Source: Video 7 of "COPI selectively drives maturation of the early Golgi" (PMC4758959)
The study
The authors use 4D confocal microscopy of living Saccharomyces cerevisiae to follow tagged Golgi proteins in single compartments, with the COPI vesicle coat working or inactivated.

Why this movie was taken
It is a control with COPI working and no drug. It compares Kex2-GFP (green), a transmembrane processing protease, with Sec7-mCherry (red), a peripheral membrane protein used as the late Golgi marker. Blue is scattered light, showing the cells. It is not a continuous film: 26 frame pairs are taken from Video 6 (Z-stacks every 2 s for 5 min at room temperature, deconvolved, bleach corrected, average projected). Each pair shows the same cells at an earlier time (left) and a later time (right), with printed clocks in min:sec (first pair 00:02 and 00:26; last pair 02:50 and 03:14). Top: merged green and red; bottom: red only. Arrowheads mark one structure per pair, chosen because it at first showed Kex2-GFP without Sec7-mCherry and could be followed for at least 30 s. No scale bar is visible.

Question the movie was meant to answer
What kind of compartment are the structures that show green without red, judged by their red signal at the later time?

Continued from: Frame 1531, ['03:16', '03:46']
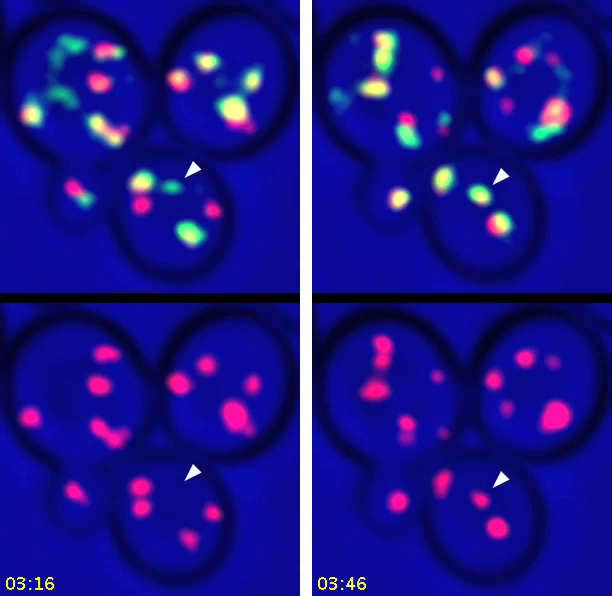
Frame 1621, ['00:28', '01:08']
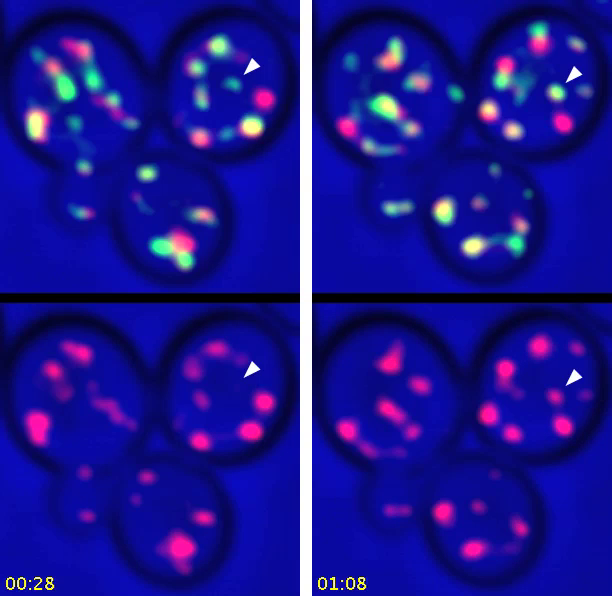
A Kex2 compartment deep in the cell beside the mother becomes early late Golgi: it has faint Kex2 and no detectable Sec7 at 00:28 and is still Sec7-negative at 00:30, but carries stronger Kex2 and modest Sec7 by 01:08. An older Sec7-only cisterna spreads across it at about 00:36 and has left or dissolved by 00:44, when the marked compartment holds only faint Sec7. Most of its Sec7 arrives later, so recruitment explains more of the gain than merger, though a small contribution from that contact is possible. Below it, a cisterna with both proteins loses Kex2 and is left with Sec7 alone, followed at nearly the same place, which fits Kex2 export before Sec7 release.

The upper-cortex compartment in this cell, marked in the 00:08/00:30 pair, has Kex2 alone at 00:08 and both proteins by 00:28, another example of Kex2 preceding Sec7.

In the lower cell, strongly dual-labelled cisternae at 00:08 give way by 00:28 to Sec7-rich membrane flanked by Kex2-rich compartments. A faint Kex2-only spot reaches the side of the old cisterna by about 00:12, and a bright Kex2-rich lobe follows there, so Kex2 has probably moved into a younger neighbour, although separation of overlapping cisternae could look the same.

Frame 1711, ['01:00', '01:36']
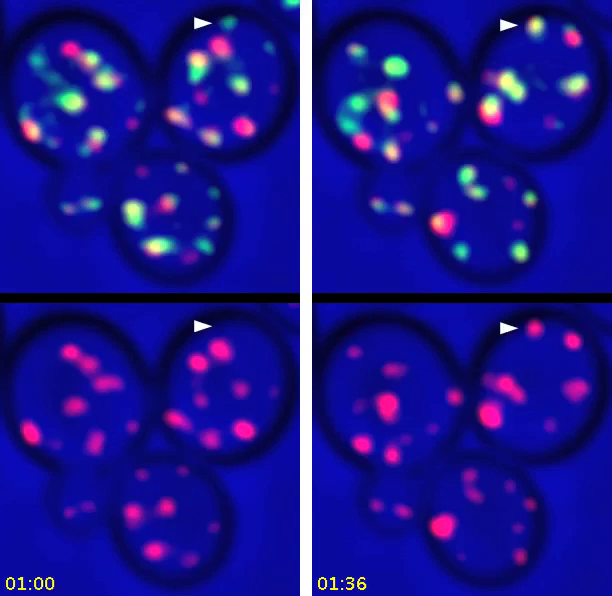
A young Kex2 compartment at the upper cortex of the cell beside the mother matures into late Golgi. It has faint Kex2 and no detectable Sec7 at 01:00, then stronger Kex2 and clear Sec7 at 01:36. At 01:08 it touches a Sec7-rich cisterna but remains distinct. In the continuous recording that cisterna dims and is gone from its place by about 01:26, while the marked compartment is still poor in Sec7, and most of the marked compartment's Sec7 arrives after that. Recruitment therefore explains the gain better than merger.

Nearby, a faint Kex2-only compartment at 01:00 carries weak amounts of both proteins at 01:08 and is Sec7-dominated at 01:36. It stays at nearly the same place throughout, so this is one cisterna passing rapidly through the whole sequence, rather than the older cisterna moving there.

The deep compartment marked in the previous pair already carries Sec7 at 01:00, narrowing its first recruitment to 00:30–01:00.

In the lower cell, a dual-labelled cisterna facing the bud becomes Sec7-dominated while staying in place, after a second dual-labelled one moves up against it near 01:20, as a Kex2-only compartment at the far cortex gains modest Sec7. Kex2 export and Sec7 recruitment thus appear to proceed side by side in different cisternae.

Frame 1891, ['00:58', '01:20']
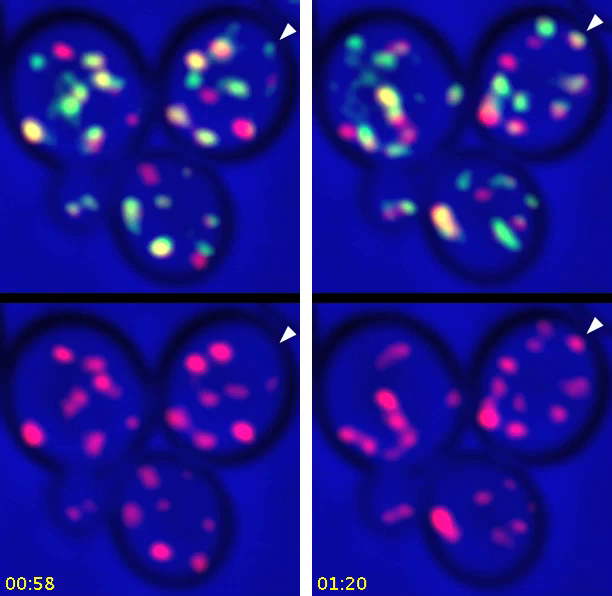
A Kex2 compartment at the outer cortex of the cell beside the mother becomes late Golgi: it has faint Kex2 and no detectable Sec7 at 00:58, then more Kex2 and clear Sec7 at 01:20. This is the compartment I described as passing quickly through the whole sequence. The dual-labelled stage at 01:20 bridges Kex2 alone at 01:00 and Sec7 dominance at 01:36. Its Sec7 is detectable from about 01:02 and rises steadily. A weak Sec7 spot nearby at 00:58 does not merge with it; it stays separate and gains Kex2 instead, so recruitment from the cytosol is the likely source here.

The upper-cortex compartment is Kex2-rich with only faint Sec7 at 01:20, so most of its Sec7 arrived in the following 16 seconds.

In the lower cell, the cisterna facing the bud changes from Kex2-rich with weak Sec7 to strong in both, before its Sec7-dominated stage at 01:36. A second dual-labelled cisterna moves up against it at about 01:20, so fusion or close contact may contribute to that increase.

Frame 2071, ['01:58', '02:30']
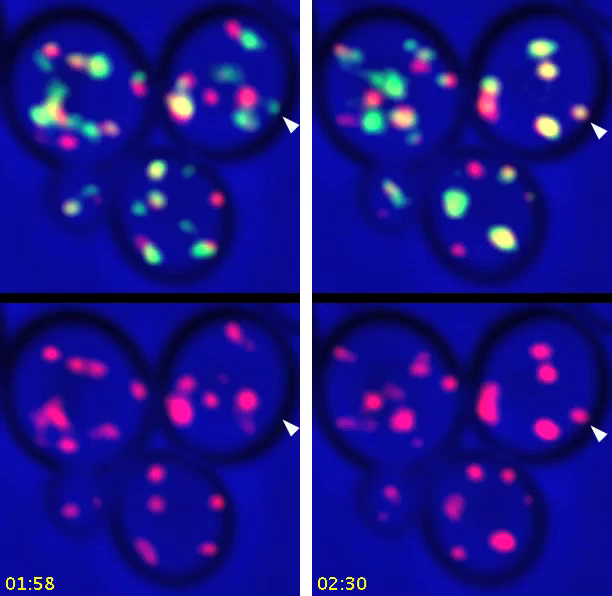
Three marked Kex2 compartments in the cell beside the mother become late Golgi. One near the lower cortex has Kex2 alone at 01:44 and both proteins strongly at 02:06; a Sec7-rich cisterna touches it but remains separate. A second, deep in the cell, begins at 01:48 as faint, spread-out Kex2 and is a compact cisterna with both proteins by 02:12. The third, at the outer cortex, has faint Kex2 and no detectable Sec7 at 01:58, then both clearly at 02:30. Its Kex2 rises first, Sec7 is detectable by about 02:06 and goes on climbing to 02:30, so recruitment there is gradual. The large dual-labelled cisterna nearby stays separate, arguing against merger with it. The Sec7-rich cisterna dims in its own place after 02:12 and is gone by about 02:20, as expected of an old cisterna releasing Sec7.

The lower cell shows Kex2 leaving: a far-cortex cisterna, followed nearly in place, goes from Kex2-rich at 01:58 through dual-labelled to Sec7 alone at 02:30. Near the bud, a Kex2 compartment brightens while the dual-labelled cisterna once beside it loses Kex2, and the two are still separate at 02:12. Kex2 recycling into the younger compartment is plausible, but no carriers are resolved.

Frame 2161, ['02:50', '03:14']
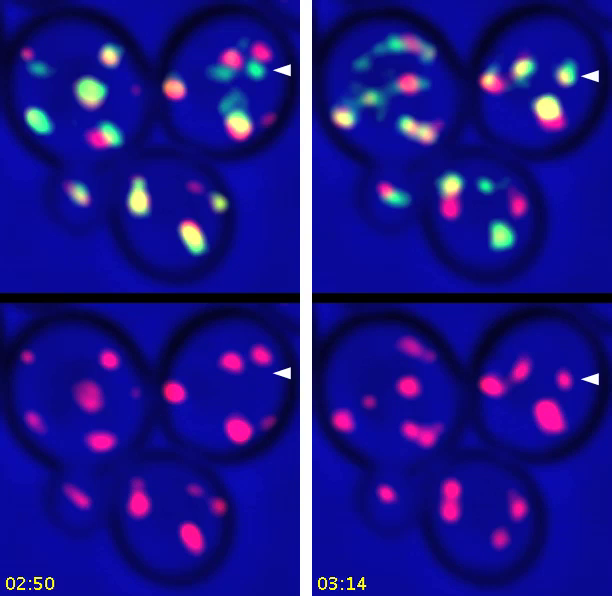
A Kex2 compartment near the outer cortex of the cell beside the mother comes to carry Sec7: clear Kex2 without detectable Sec7 at 02:50, then both proteins at 03:14. This is a weak case for recruitment alone, because from about 02:52 one of two adjacent Sec7-rich cisternae lies over or against it and is not seen separately again after about 03:02. The other Sec7-rich cisterna dims and disappears by about 03:12 while a nearby faint Kex2-only compartment gains Sec7 and remains distinct, a clearer example. Those older cisternae are the two dual-labelled ones of 02:30: they lose Kex2 between about 02:40 and 02:50 as Kex2-only membrane appears beside them, consistent with recycling.

The previously marked compartment finishes: Kex2 alone at 01:58, both at 02:30, weak Sec7 alone at 02:50 and nothing at 03:14.

In the lower cell, the bud-facing cisterna becomes Sec7-only beside a dual-labelled one, which began as a separate young Kex2 compartment that came to touch it. Another cisterna turns from strongly dual-labelled to Kex2-rich with weak Sec7. This is not reversal of maturation: from about 03:02 Sec7-rich membrane draws out of it as a strand and reaches the side cisterna by about 03:12, leaving the Kex2-rich part behind. Two cisternae of different age have probably separated.

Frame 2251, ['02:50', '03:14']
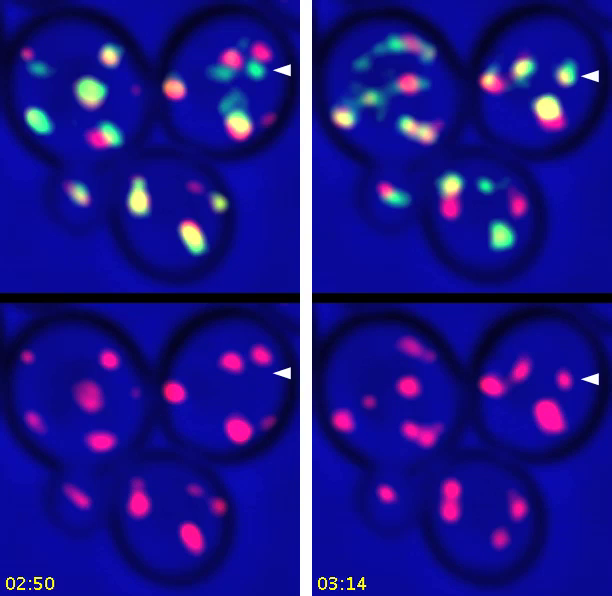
The system has not advanced: this is the same pair of moments, 02:50 and 03:14, so the marked compartment's gain of Sec7 counts once.

Unmarked cisternae in the mother cell fit maturation. At the far cortex, a Kex2-rich cisterna with weak Sec7 gains clearly more Sec7 while staying nearly in place. Deeper in the cell, a large Kex2-rich cisterna with moderate Sec7 becomes Sec7-dominated. In the continuous recording it is one cisterna, which carries both proteins strongly until about 03:08 and loses most of its Kex2 by 03:14, as faint, spread-out Kex2 membrane appears around it. Kex2 therefore left within several seconds, probably into that membrane. A small part of the spread-out membrane carries or adjoins Sec7 at 03:14.

Across the pairs, every marked Kex2-only compartment later carries Sec7. Most are therefore probably cisternae about to become late Golgi, rather than stable endosomes, although only structures that could be tracked were chosen.

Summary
Golgi cisternae in these yeast cells mature individually and out of step, so compartments at every stage coexist with COPI working. In each marked case between 00:02 and 04:36, a compartment first carries Kex2 without detectable Sec7, then gains Sec7 and usually more Kex2. Sec7 presumably binds from the cytosol, whereas Kex2 must arrive in membrane. The continuous recording from which the pairs were cut fills the gaps, and its edited part isolates two of the marked cisternae. The side-cortex one in the lower cell has Kex2 from 01:00, clear Sec7 from about 01:26, mostly Sec7 by 01:50 and no Kex2 after about 01:58; its Sec7 fades after 02:12. The mother's cisterna of the 00:14/00:34 pair gains Sec7 from 00:20, loses Kex2 by about 00:48 and Sec7 by about 01:10. Loss of Kex2 before Sec7 fits recycling into younger cisternae. The pairs are out of order and some notes repeat a pair. In a few cases contact with an older cisterna leaves the source of some Sec7 open.

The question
The Kex2-positive, Sec7-negative structures followed here are most likely young cisternae about to become late Golgi. Each marked one has detectable Sec7 at its later time. The clearest pairs are 01:24/01:40 and 01:02/01:22, where no Sec7-bearing cisterna reached the compartment, and 01:08/01:40, which is one of the isolated tracks. The weakest is 02:50/03:14, where a Sec7-rich cisterna came to lie on the marked one.

The answer is clear for the chosen structures but partial for all such structures. Only trackable examples were marked, and there is no early-Golgi or endosome marker. A stable endosome would not be expected to gain Sec7, but some unmarked structures could be endosomes.

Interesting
1. Kex2 leaves before Sec7, sometimes as an adjacent compartment gains Kex2 (03:36–04:14, lower cell; 02:40–02:50, cell beside the mother). This could be direct local recycling. I am sure of the order, but not of the transfer. Other work assigns recycling of late-Golgi residents to AP-1 and Ent5 rather than COPI (PMC12458367). Photoconverting Kex2 in one cisterna, with COPI or AP-1 inactivated, would test it.

2. The Kex2-only stage varies, from about 4 seconds (01:30/01:42) to about half a minute (side cortex of the lower cell; far cortex of the mother before 04:24). Sec7 recruitment may await a threshold of Arf1 or Rab activity. My confidence in the cause is low to moderate, because dim Sec7 may go undetected. Continuous tracking with a Ypt1 or Ypt31 reporter and an early-Golgi marker would test it.

3. One lower-cell cisterna seems to go backward, from strongly dual-labelled to Kex2-rich with weak Sec7 (02:50/03:14), but Sec7-rich membrane is drawn out of it as a strand at about 03:02–03:12 and reaches the side cisterna. Two cisternae of different age had probably been touching; transfer of Sec7-bearing membrane from one cisterna is the alternative. Faster, higher-resolution volumes, with photoconversion to mark that cisterna, would decide.

